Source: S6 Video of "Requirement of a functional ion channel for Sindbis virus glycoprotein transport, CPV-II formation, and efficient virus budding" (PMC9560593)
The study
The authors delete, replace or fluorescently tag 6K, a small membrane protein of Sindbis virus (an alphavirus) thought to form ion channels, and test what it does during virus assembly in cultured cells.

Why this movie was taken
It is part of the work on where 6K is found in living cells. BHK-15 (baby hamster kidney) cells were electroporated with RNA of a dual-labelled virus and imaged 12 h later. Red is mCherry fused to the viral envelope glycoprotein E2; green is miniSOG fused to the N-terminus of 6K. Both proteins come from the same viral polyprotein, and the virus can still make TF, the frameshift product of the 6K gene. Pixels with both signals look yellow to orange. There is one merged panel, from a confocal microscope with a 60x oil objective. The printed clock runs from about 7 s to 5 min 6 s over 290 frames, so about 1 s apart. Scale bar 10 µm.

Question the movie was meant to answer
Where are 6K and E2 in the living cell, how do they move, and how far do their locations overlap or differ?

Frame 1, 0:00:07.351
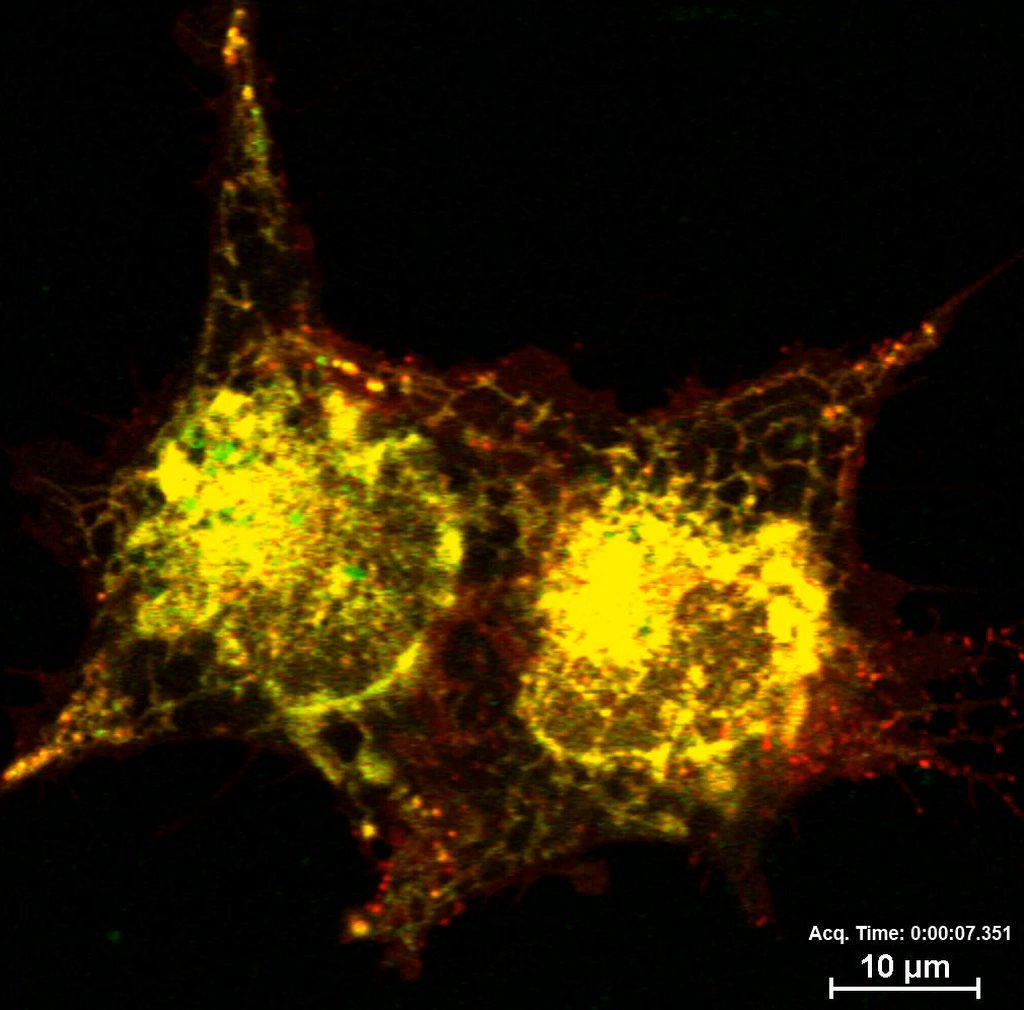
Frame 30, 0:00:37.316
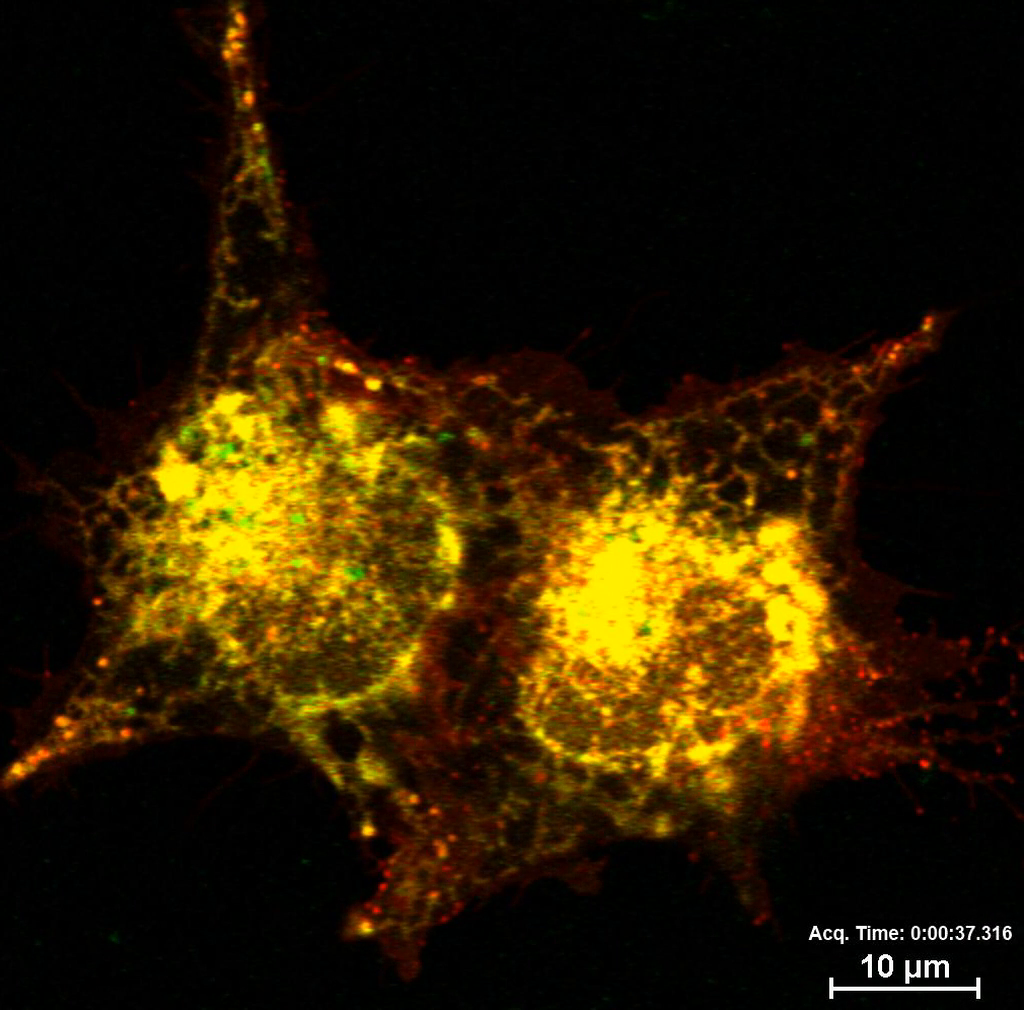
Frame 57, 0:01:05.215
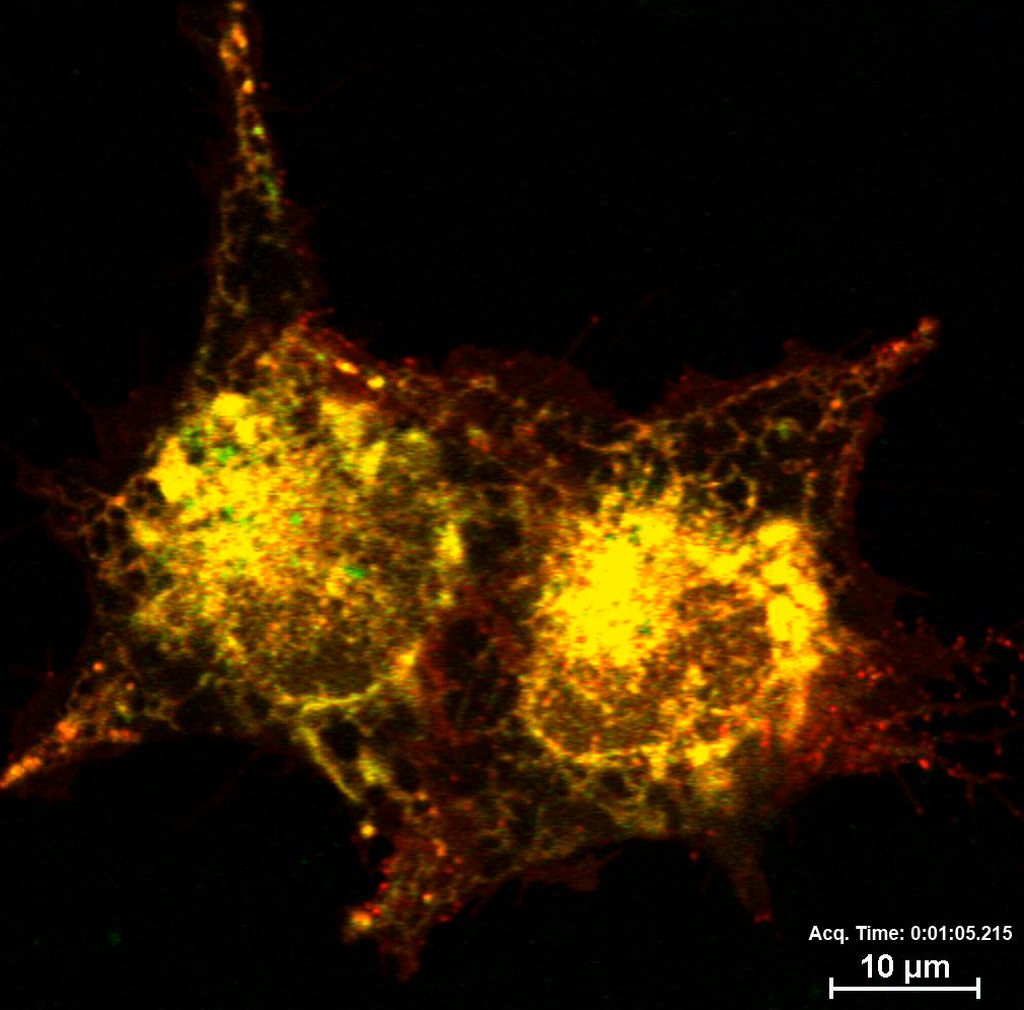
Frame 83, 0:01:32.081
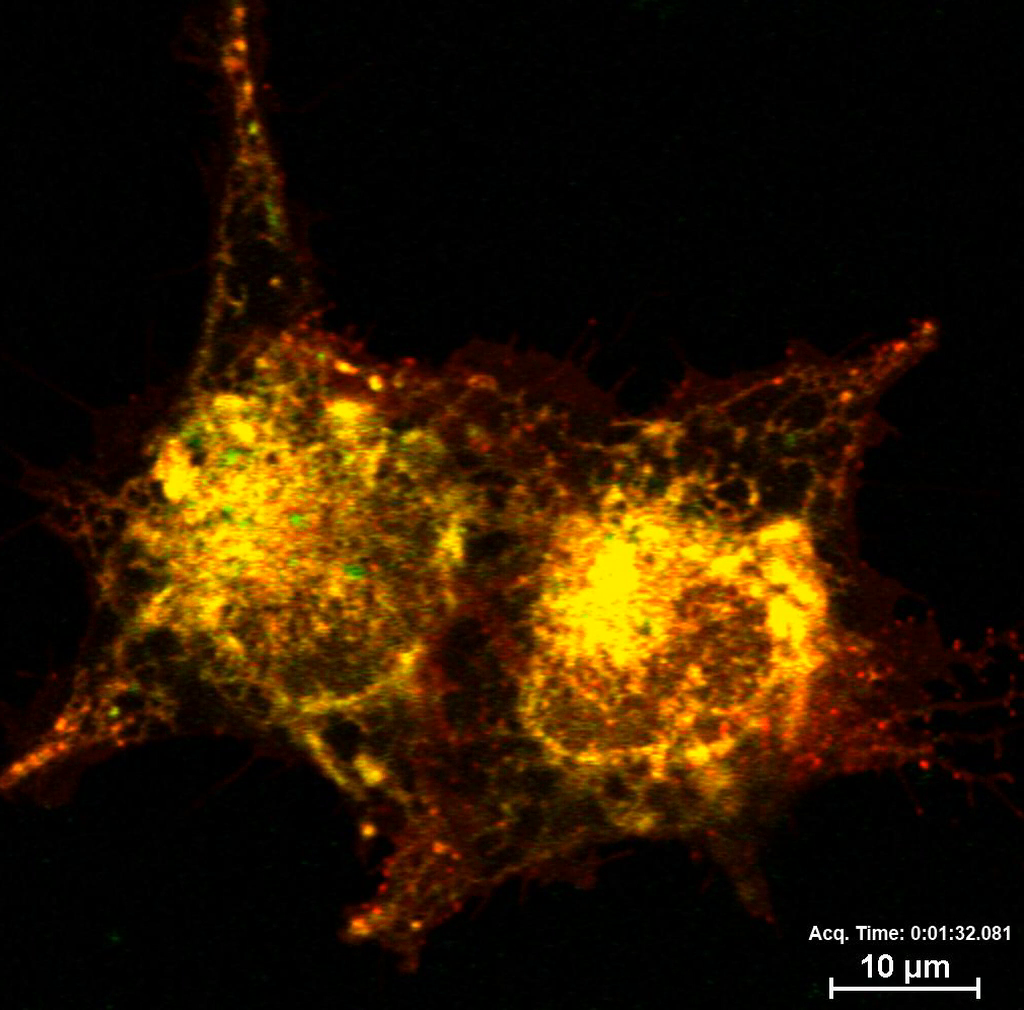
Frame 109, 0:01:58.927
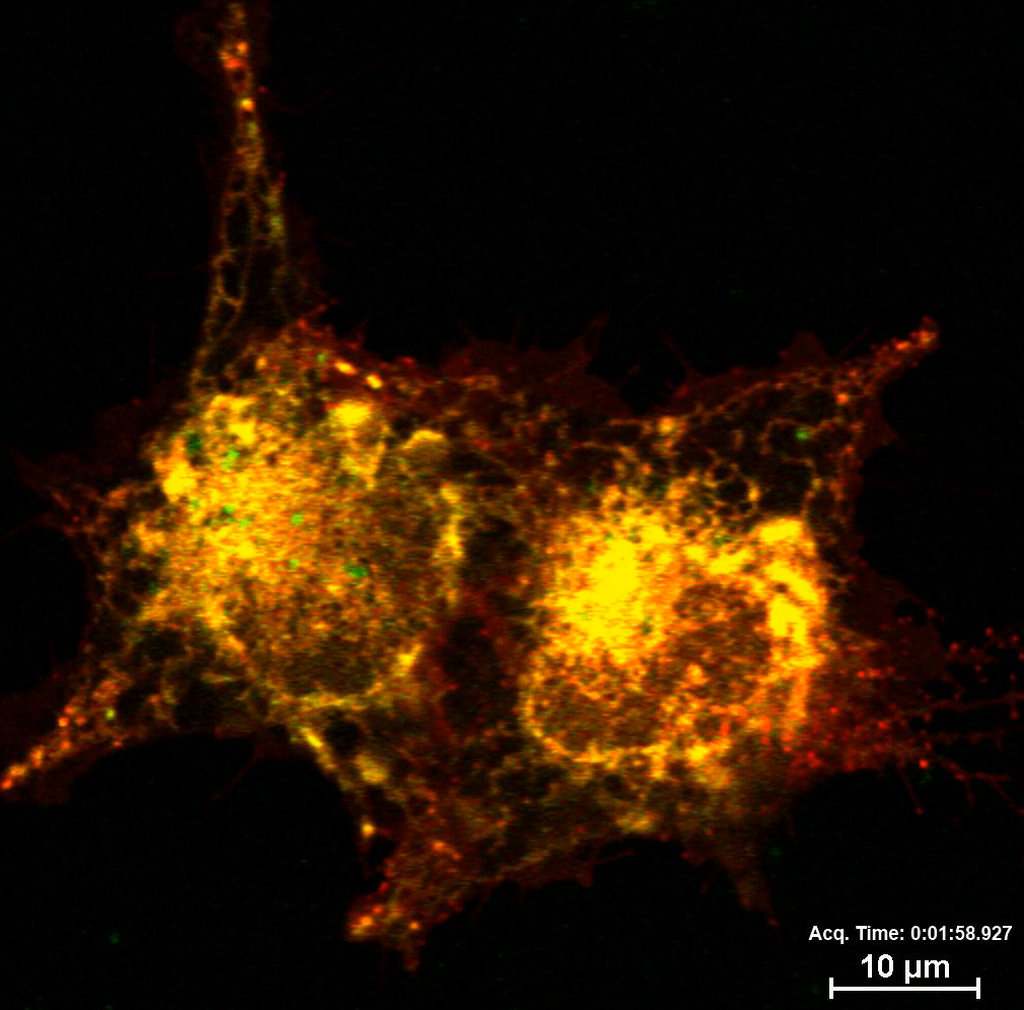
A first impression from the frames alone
Two anchored, E2-poor 6K-channel bodies lose signal at different rates, both slower than the ER. Seen: both stay nearly in place for five minutes while the ER around them remodels. The notes' measurements give a loss of about a fifth for the central spot, about half for the larger patch and over 60% for the ER. Inference: the two bodies may differ in kind, for example one autofluorescent body and one protected or slowly exchanging 6K store. Known: mCherry tolerates acid and protease fairly well, so a degradative lysosome that had received E2-mCherry should usually show mCherry. These bodies do not, so they are either lysosomes outside the E2 route, non-viral flavin or lipofuscin bodies, or membranes that hold 6K without E2.

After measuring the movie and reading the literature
One slow-fading green spot, probably not viral
In one cell making green-tagged viral 6K, 1 of 2 green bodies fades more slowly than its surroundings, but it starts near the display ceiling and slow-fading green granules also occur in neighbouring cells with no visible 6K pattern in another movie, so background cell fluorescence is a likelier cause than a special 6K store.

No mock or untagged-virus cell was filmed, and my attempt to recover unclipped green values failed, so the spot's nature remains inferred.

The claim is that two fixed, E2-poor green bodies over the left nucleus lose signal at different rates, both more slowly than the ER. The bodies, their stillness and the raw losses are there: spot about 19%, patch about 52%, unsaturated ER about 62-64%. Red hardly changes, so the loss is bleaching rather than focus.

Only 1 of the 2 bodies bears out the rate claim. From frame 81 onward the patch keeps 0.54 and the ER 0.53. Windows as bright as the patch keep anywhere from 0.17 to 0.63, and dim ER keeps 0.43-0.53. The patch is an E2-poor place with ordinary bleaching.

The spot is slower: half-life about 840 s, also in the later part of the movie, and above the 99th percentile of equally bright fixed places in its own cell. Three things weaken this. A tracked comparison does not separate it (0.79 against a 95% limit of 0.82). Bright areas in the right cell, clipped to the end, retain up to 0.95. And the spot starts near the display ceiling, with 17-19% of its pixels at or above 232; subtracting ER haze even makes it rise. Saturation lowers the apparent loss but probably does not create all of it.

The most useful comparison is S3. A neighbouring cell without an ER-like 6K pattern has green-only granules; 3 of 3 tracked keep 0.84-0.93 over three minutes, and the neighbour regions 0.87, while infected ER falls to 0.54-0.57. In S7 four green-only bodies keep about 0.62-0.98 against 0.44 for the green network, but they start near the ceiling. These neighbours are not proven uninfected. Two results go the other way: an extracellular green speck faded like the ER, and the brightest neighbour peaks in S5 dropped by nearly half (untracked). So rate alone does not identify a body.

The paper uses this movie for 6K/E2 colocalisation and does not mention the bodies. Its reviewer response notes rapid miniSOG bleaching. Separating a fast-bleaching probe from slow autofluorescence is established (PMC9373304).

I judge it ordinary: one slow spot, likely autofluorescent and partly clipped, and one unremarkable patch. Untagged-virus and mock cells at identical, unsaturated gain would decide.

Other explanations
1. Display saturation of an ordinary miniSOG body, about 20%. For: the spot starts near the ceiling; a green-only body in S7 sits flat at 216-221 with red about 65, and a BT.601/709 colour mismatch would put pure green near 215 and yellow near 240, so the spot may start at about 251 of 255. This is hand calculation, untested (a check failed). Against: ER-rate decay would need an unclipped start near 478, and after frame 90 the half-life is still 842 s.
2. Protected or concentrated miniSOG-6K with little E2, about 15%. For: bleaching can depend on surroundings (inference). Against: slow granules in S3 cells with no visible 6K pattern; no independent 6K stain.
3. Replenishment by 6K exchange, about 5%. Against: the surrounding pool is itself losing signal (inference).
4. Two bodies of different kind: the rates differ (836 and 250 s), but the patch is not separable from the ER, so this is spot against everything else, n = 1.

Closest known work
Nearest: PMC9373304 (opened in passages): bleaching kinetics separate probes from slowly bleaching autofluorescence, including worm gut granules. Same: slow granules against a faster probe. Differs: other probes, other organism, ultraviolet autofluorescence. What is left as new: only that one such spot may sit in this 6K movie. PMC9560593 (source, opened): same movie, bodies not reported. PMC12197650 (opened in passages): 6K mainly in the ER; cites RRV 6K not colocalising with lysosome or autophagosome markers, which speaks against a lysosomal 6K store. PMC10624656 (abstract opening only): lipofuscin-like autofluorescence in microglial lysosomes. PMC6382843, PMC3071375, PMC7058016 (abstract openings only): miniSOG and LOV flavin photophysics; bleaching in cells not checked.

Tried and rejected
Focus or drift: red nearly flat, spot SD under 1 px. Repeated frames: smallest frame difference 1.01, none identical. Haze subtraction makes the spot rise, read as clipping rather than growth. Tracked random-site null, which goes against the spot, is biased because tracking seeks green; the fixed-site null is preferred but both are reported. Size by green-minus-red threshold shrinks, but depends on the fading haze and was not used. Colour-matrix inversion to recover unclipped green failed for lack of memory.

